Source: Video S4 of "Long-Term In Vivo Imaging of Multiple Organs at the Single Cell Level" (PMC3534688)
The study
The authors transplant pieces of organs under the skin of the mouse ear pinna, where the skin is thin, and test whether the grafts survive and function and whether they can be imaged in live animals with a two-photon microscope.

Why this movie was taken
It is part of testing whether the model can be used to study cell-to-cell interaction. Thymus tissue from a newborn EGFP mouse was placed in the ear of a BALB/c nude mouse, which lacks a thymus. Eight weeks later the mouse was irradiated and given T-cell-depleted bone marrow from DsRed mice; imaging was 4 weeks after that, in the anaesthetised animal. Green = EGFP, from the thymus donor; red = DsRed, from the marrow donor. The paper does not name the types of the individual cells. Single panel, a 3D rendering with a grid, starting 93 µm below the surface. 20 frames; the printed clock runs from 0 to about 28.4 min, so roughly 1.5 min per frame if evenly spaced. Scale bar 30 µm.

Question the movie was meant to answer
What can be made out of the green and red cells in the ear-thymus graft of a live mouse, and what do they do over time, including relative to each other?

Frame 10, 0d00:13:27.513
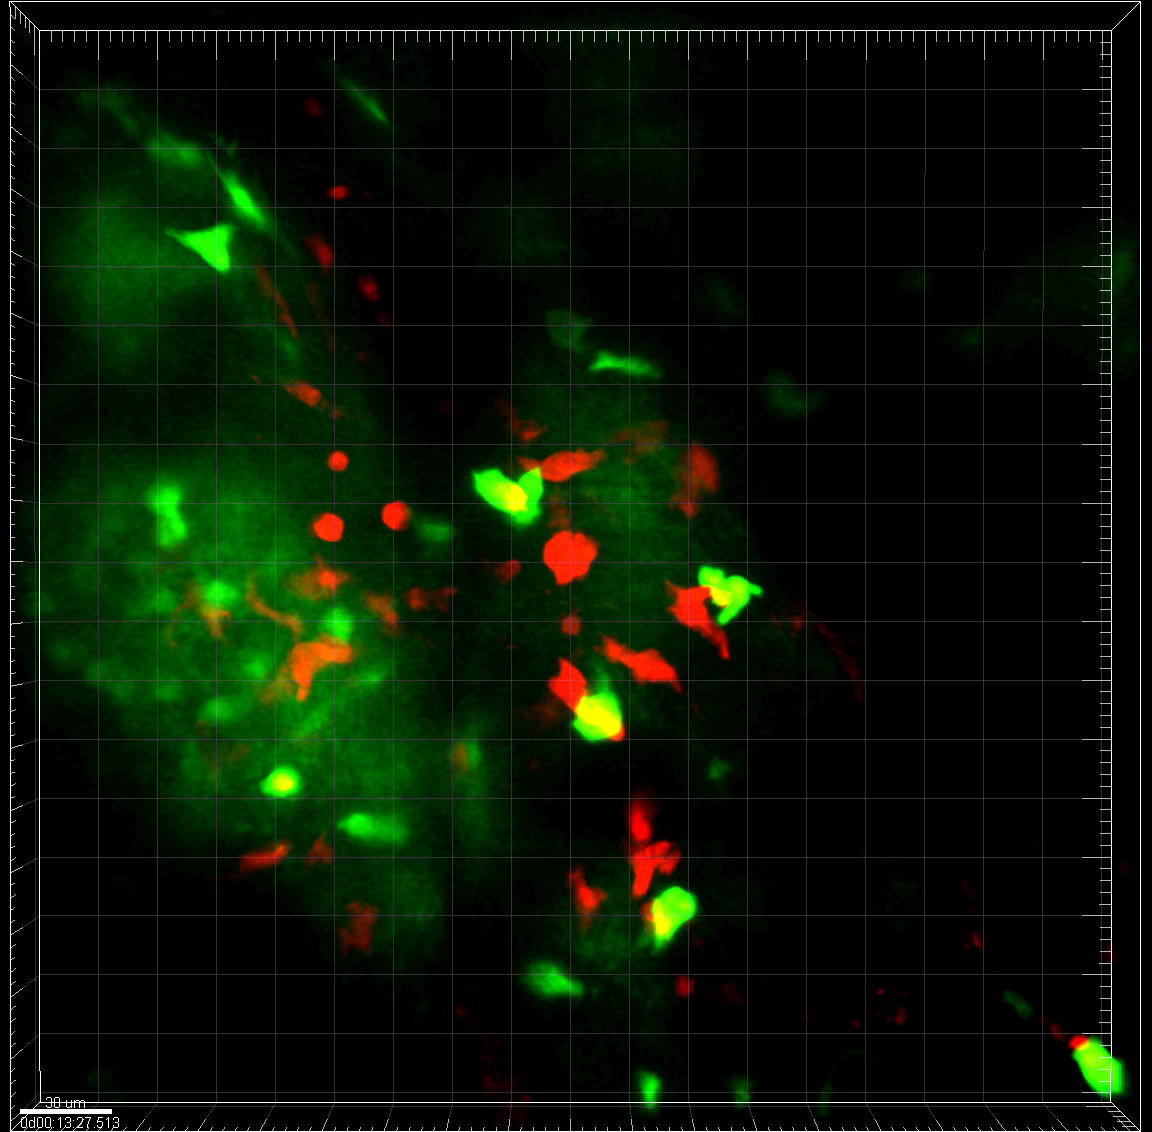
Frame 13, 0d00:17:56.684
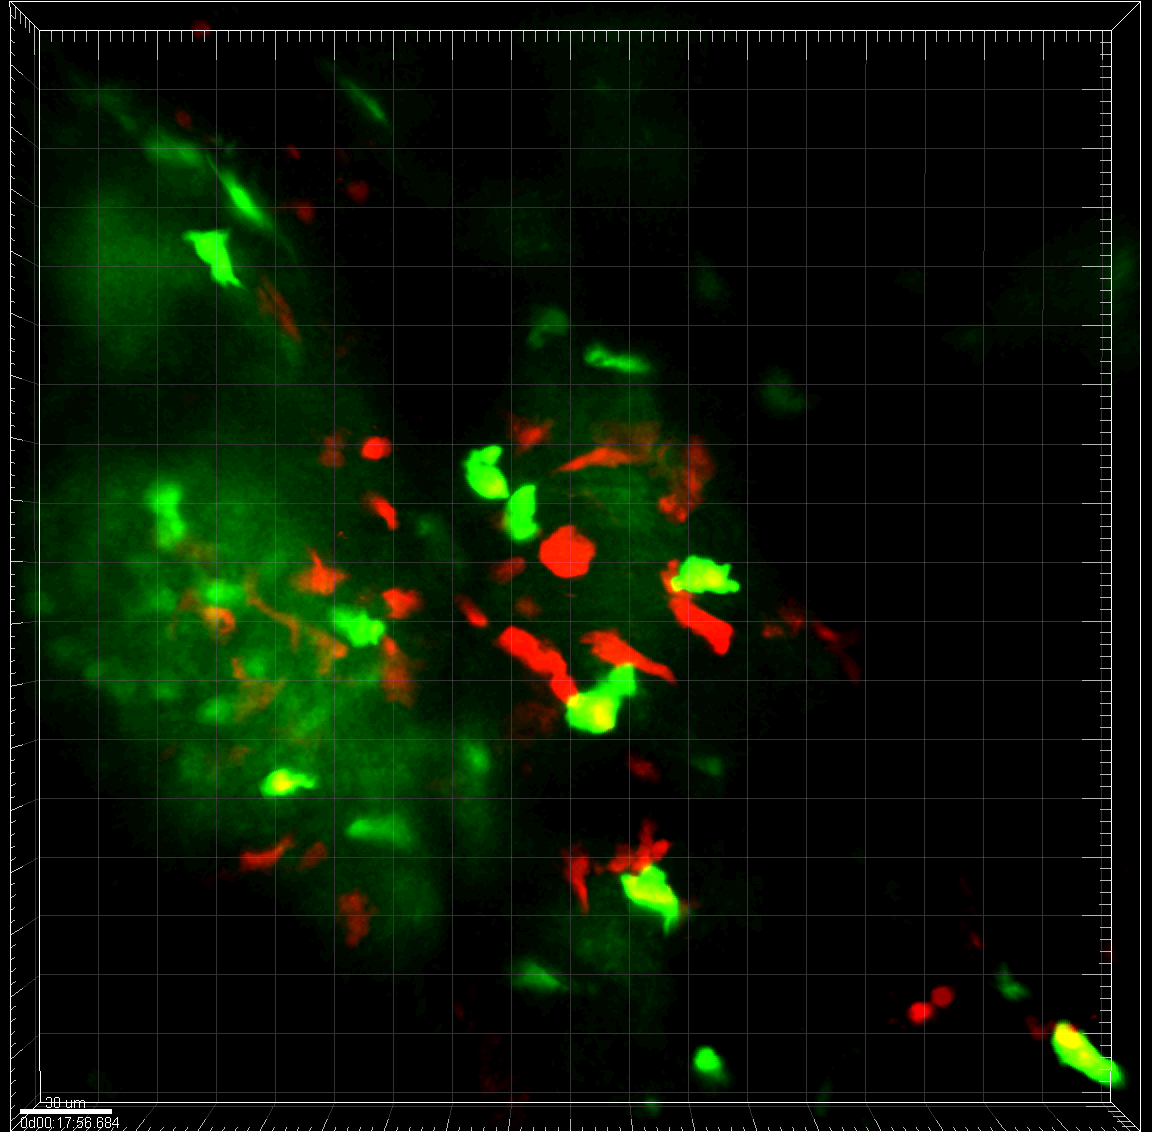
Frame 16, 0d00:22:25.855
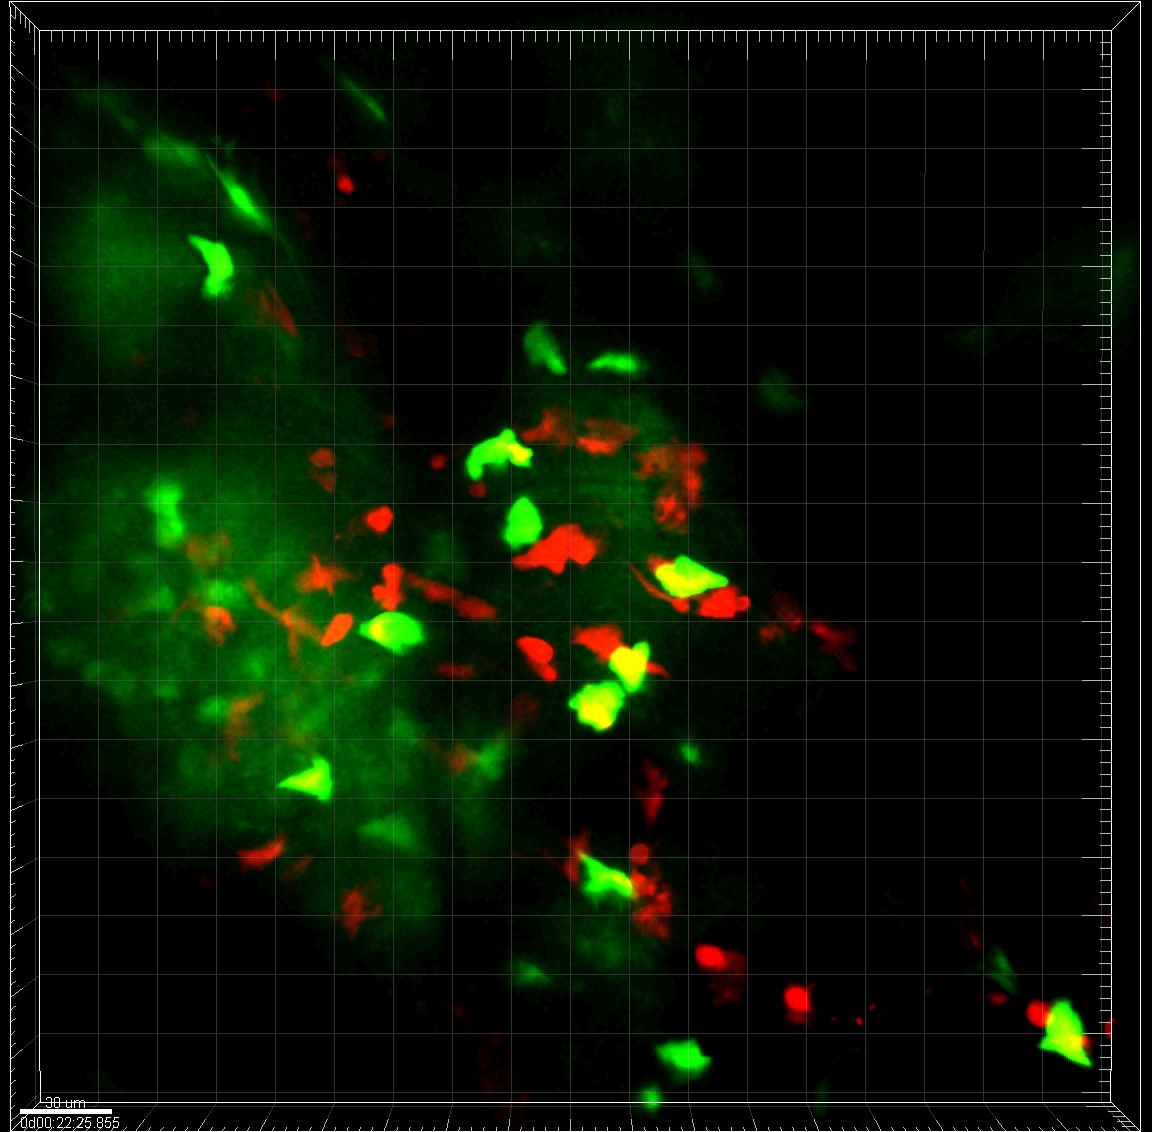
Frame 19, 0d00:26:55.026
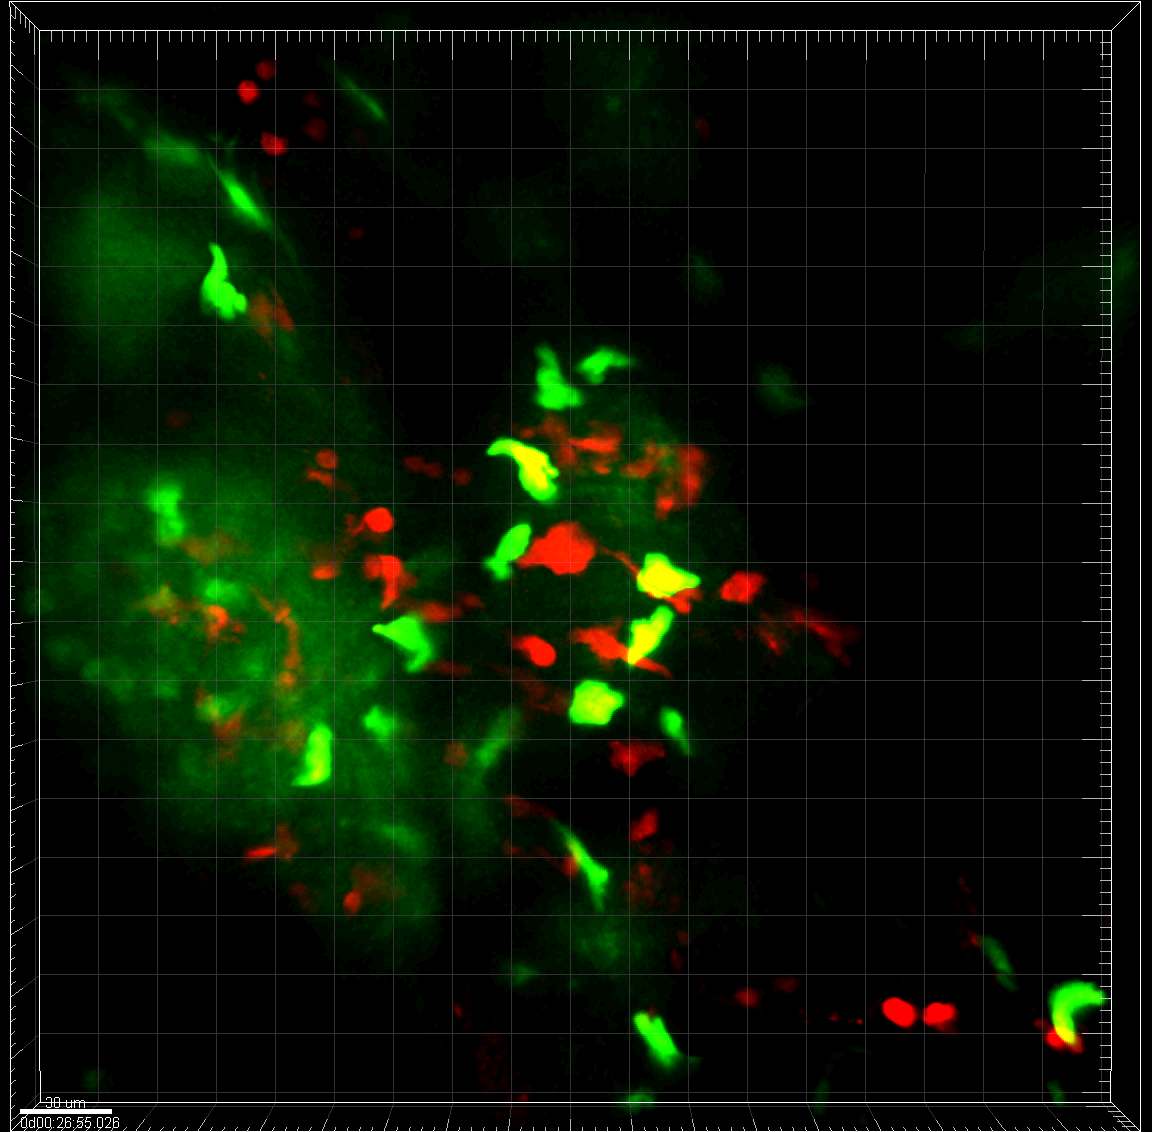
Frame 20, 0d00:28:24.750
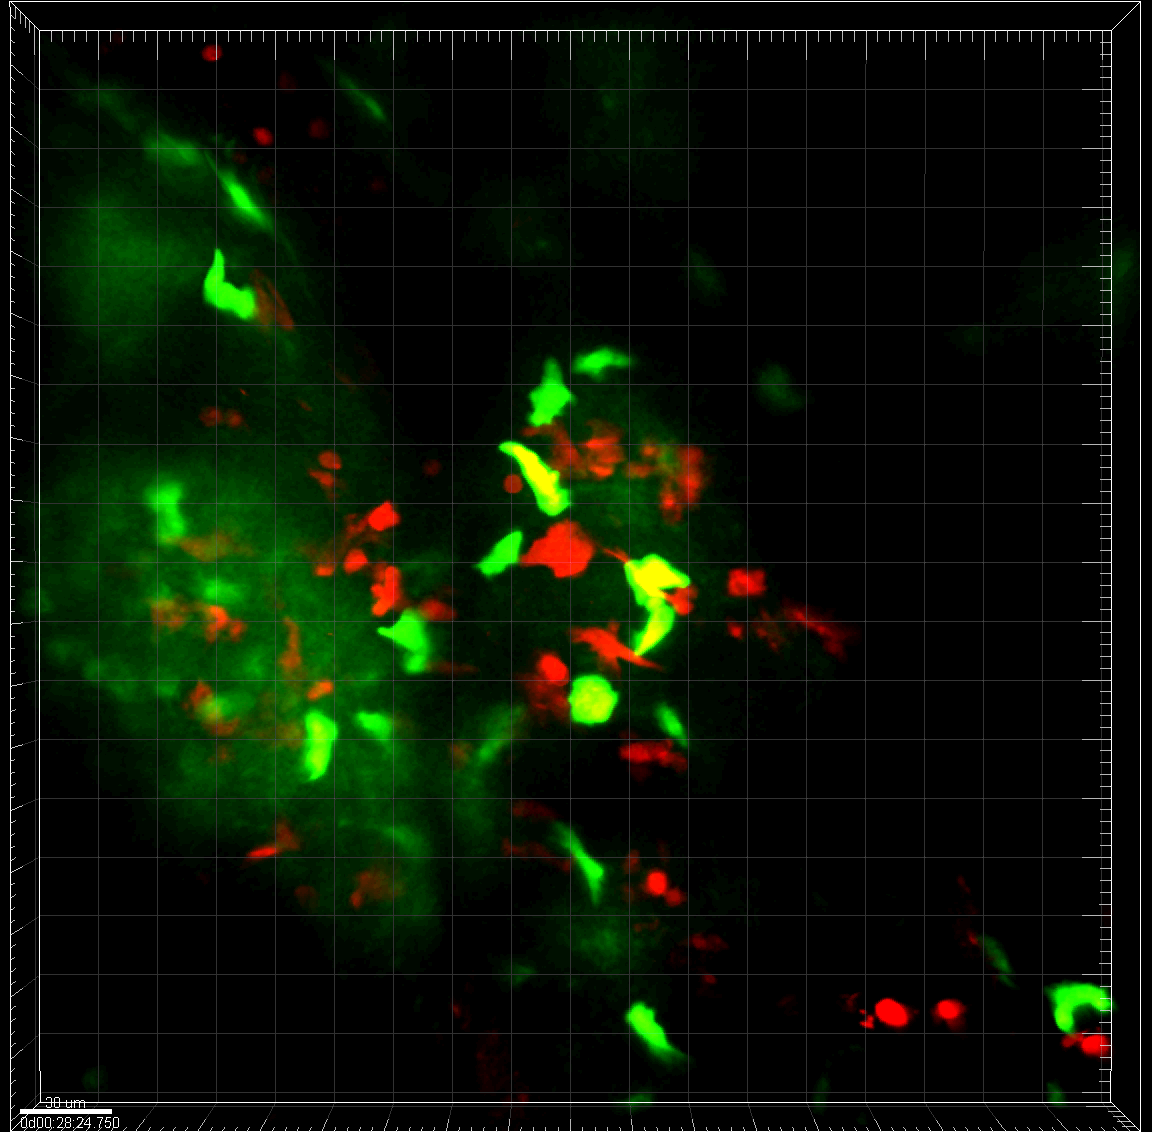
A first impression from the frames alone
A migrating donor cell acquires DsRed signal after contact and keeps it when its partner leaves. Seen: the cell is almost purely EGFP-positive until DsRed cells press on it (frames 8-10). Double signal then comes and goes around frames 11-13, spreads over most of the body by frames 15-16, and moves with the cell. In frames 18-20 its rounded DsRed neighbour separates outward while the EGFP cell continues inward, still double. Known: macrophages and dendritic cells can nibble membrane from neighbours or engulf them, and thymic macrophages clear dying thymocytes. Inference: this is the best uptake candidate in the movie, because contact, gain, separation and retention occur in order. A thin DsRed process and possible cells above or below still allow overlap.

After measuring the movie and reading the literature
Donor cell turns yellow; uptake not shown
One green thymus-donor cell in a live mouse gains red signal while red marrow-derived cells crowd it, but the red starts rising before they touch and red material still sticks out of it at the end, so overlap plus colour leakage is the likelier reading and uptake is neither shown nor excluded.

What would settle this cannot be run here: optical sections, unclipped intensities and unmixing. The cause is therefore untested, and everything below concerns one cell in one movie.

Seen: a green thymus-donor cell turns yellow while migrating. Its core red climbs from about 40 at frame 5 to full scale at frames 18-20, with a dip at frame 12. A rounded red neighbour moves away by frame 19 and the cell stays yellow.

Two of the first reader's four ordered steps fail. Gain starts before contact: a dim cell-shaped red image exists from frame 2 and rises from 41 to 107 in frames 5-8, when the nearest red cell is still 25 to 6 pixels away; first contact is frame 9. Separation is incomplete: of two red cells that converge, one departs, while a thin red process stays along the green cell and the red inside it is continuous at frame 19 with 417 pixels outside.

I favour overlap with a red cell or process, added to leakage of EGFP into the red channel, at about 70%. One lower-right cell throws a complete crescent-shaped red copy of itself, and in 83 repeated measurements of untouched green cells red follows green clipping (Spearman 0.86). The Methods passages mention no unmixing. Fig 5d, apparently the same field in a single section, shows the two cells that are yellow in movie frame 1 as mostly green.

Several measurements go against this. Red rises before contact while green edge steepness and clipping are flat, so leakage does not explain that rise and its cause is unknown. Early on the border cell is less red than other cells at equal clipping, so there is no single leakage curve. Two other tracks change red without matching green. The leakage ceiling of about 140, against 206-247 late in the border cell, rests on four measurements of one cell. S3 shows little red in bright green, at other settings. Late red fills the green outline closely, as uptake would.

Uptake stays at about 20%. Two other green cells turn yellow beside red cells; one that lies against a red cell for eight frames does not. Neither count separates overlap from uptake.

The passages read do not report the event, and none of the three other movies has DsRed cells. The nearest opened paper, PMC4811443, already shows intracellular protein passing from thymocytes to thymic epithelium; PMC6957271 shows engulfment live in slices. What is left is a caution: yellow in this rendering is not evidence of a double-positive cell.

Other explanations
Uptake of DsRed by the green cell (nibbling or engulfing), about 20%. For: late red 206-247 exceeds the 4 untouched measurements at similar clipping (115-140, one cell), fills the body and moves with it; 2 other green cells go from a yellow spot to a mostly yellow body beside red cells. Against: rise begins before contact, drop at frame 12, red continuous with red outside. Deciding tests (sections, unclipped total red) cannot be run.

Leakage alone, about 10% (inside the 70%). For: pre-contact cell-shaped red; green area and clipping grow in frames 1-6. Against: red doubles from frame 10 to 18 with green area, clipping and edge steepness almost flat.

A red cell engulfing or wrapping the green cell, about 5%. For: red processes along and beyond it. Against: no red ring outside the green, and the green cell keeps moving.

Cell always carrying both colours, or another cause of the pre-contact rise such as depth change, about 5%. Against the first: red is only 24-41 in frames 3-5.

Frame or display artefact: no jump in frame totals.

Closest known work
Nearest opened: PMC4811443 (passages): thymic epithelial cells acquire intracellular ZsGreen or TdTomato from thymocytes, by flow cytometry. Same direction if the green cell is stroma and the red one a thymocyte (neither type is known here); differs in no live event. Left as new would be only a live view of one such transfer in a graft, which is not shown.
PMC6957271 (passages): two-photon thymic slices, thymocytes dying in contact with or engulfed by GFP phagocytes. Same contact and engulfment, already seen live; differs in slices and a death reporter.
PMC9754631 (passages): two origins of thymic macrophages, with embryonic thymus transplants; makes a donor macrophage plausible, does not identify this cell.
PMC8803313: opening attempted, no calls left, so abstract only (epithelial-to-dendritic antigen transfer).
Not opened, search text only: PMC3660248, PMC6525199, PMC11293686, PMC8231098, PMC6886781 (bleed-through gives false positives), PMC5968092 (ear-pinna islet imaging).

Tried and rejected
Red/green ratio at the unclipped rim: contaminated by adjacent red cells. Edge width from green profiles: no value for any printed cell, dropped (first script failed). Red by depth inside the green outline with red neighbours excluded: rises at every depth, most in the core, while rim green stays about the same; it cannot separate uptake from overlap. Pure leakage: rejected, red doubles at nearly constant green measures. Leakage as the cause of the pre-contact rise: not supported, green measures are flat in frames 5-9. Contact alone being enough: 1 green cell at about (523,515) lies against a large red cell and stays green.

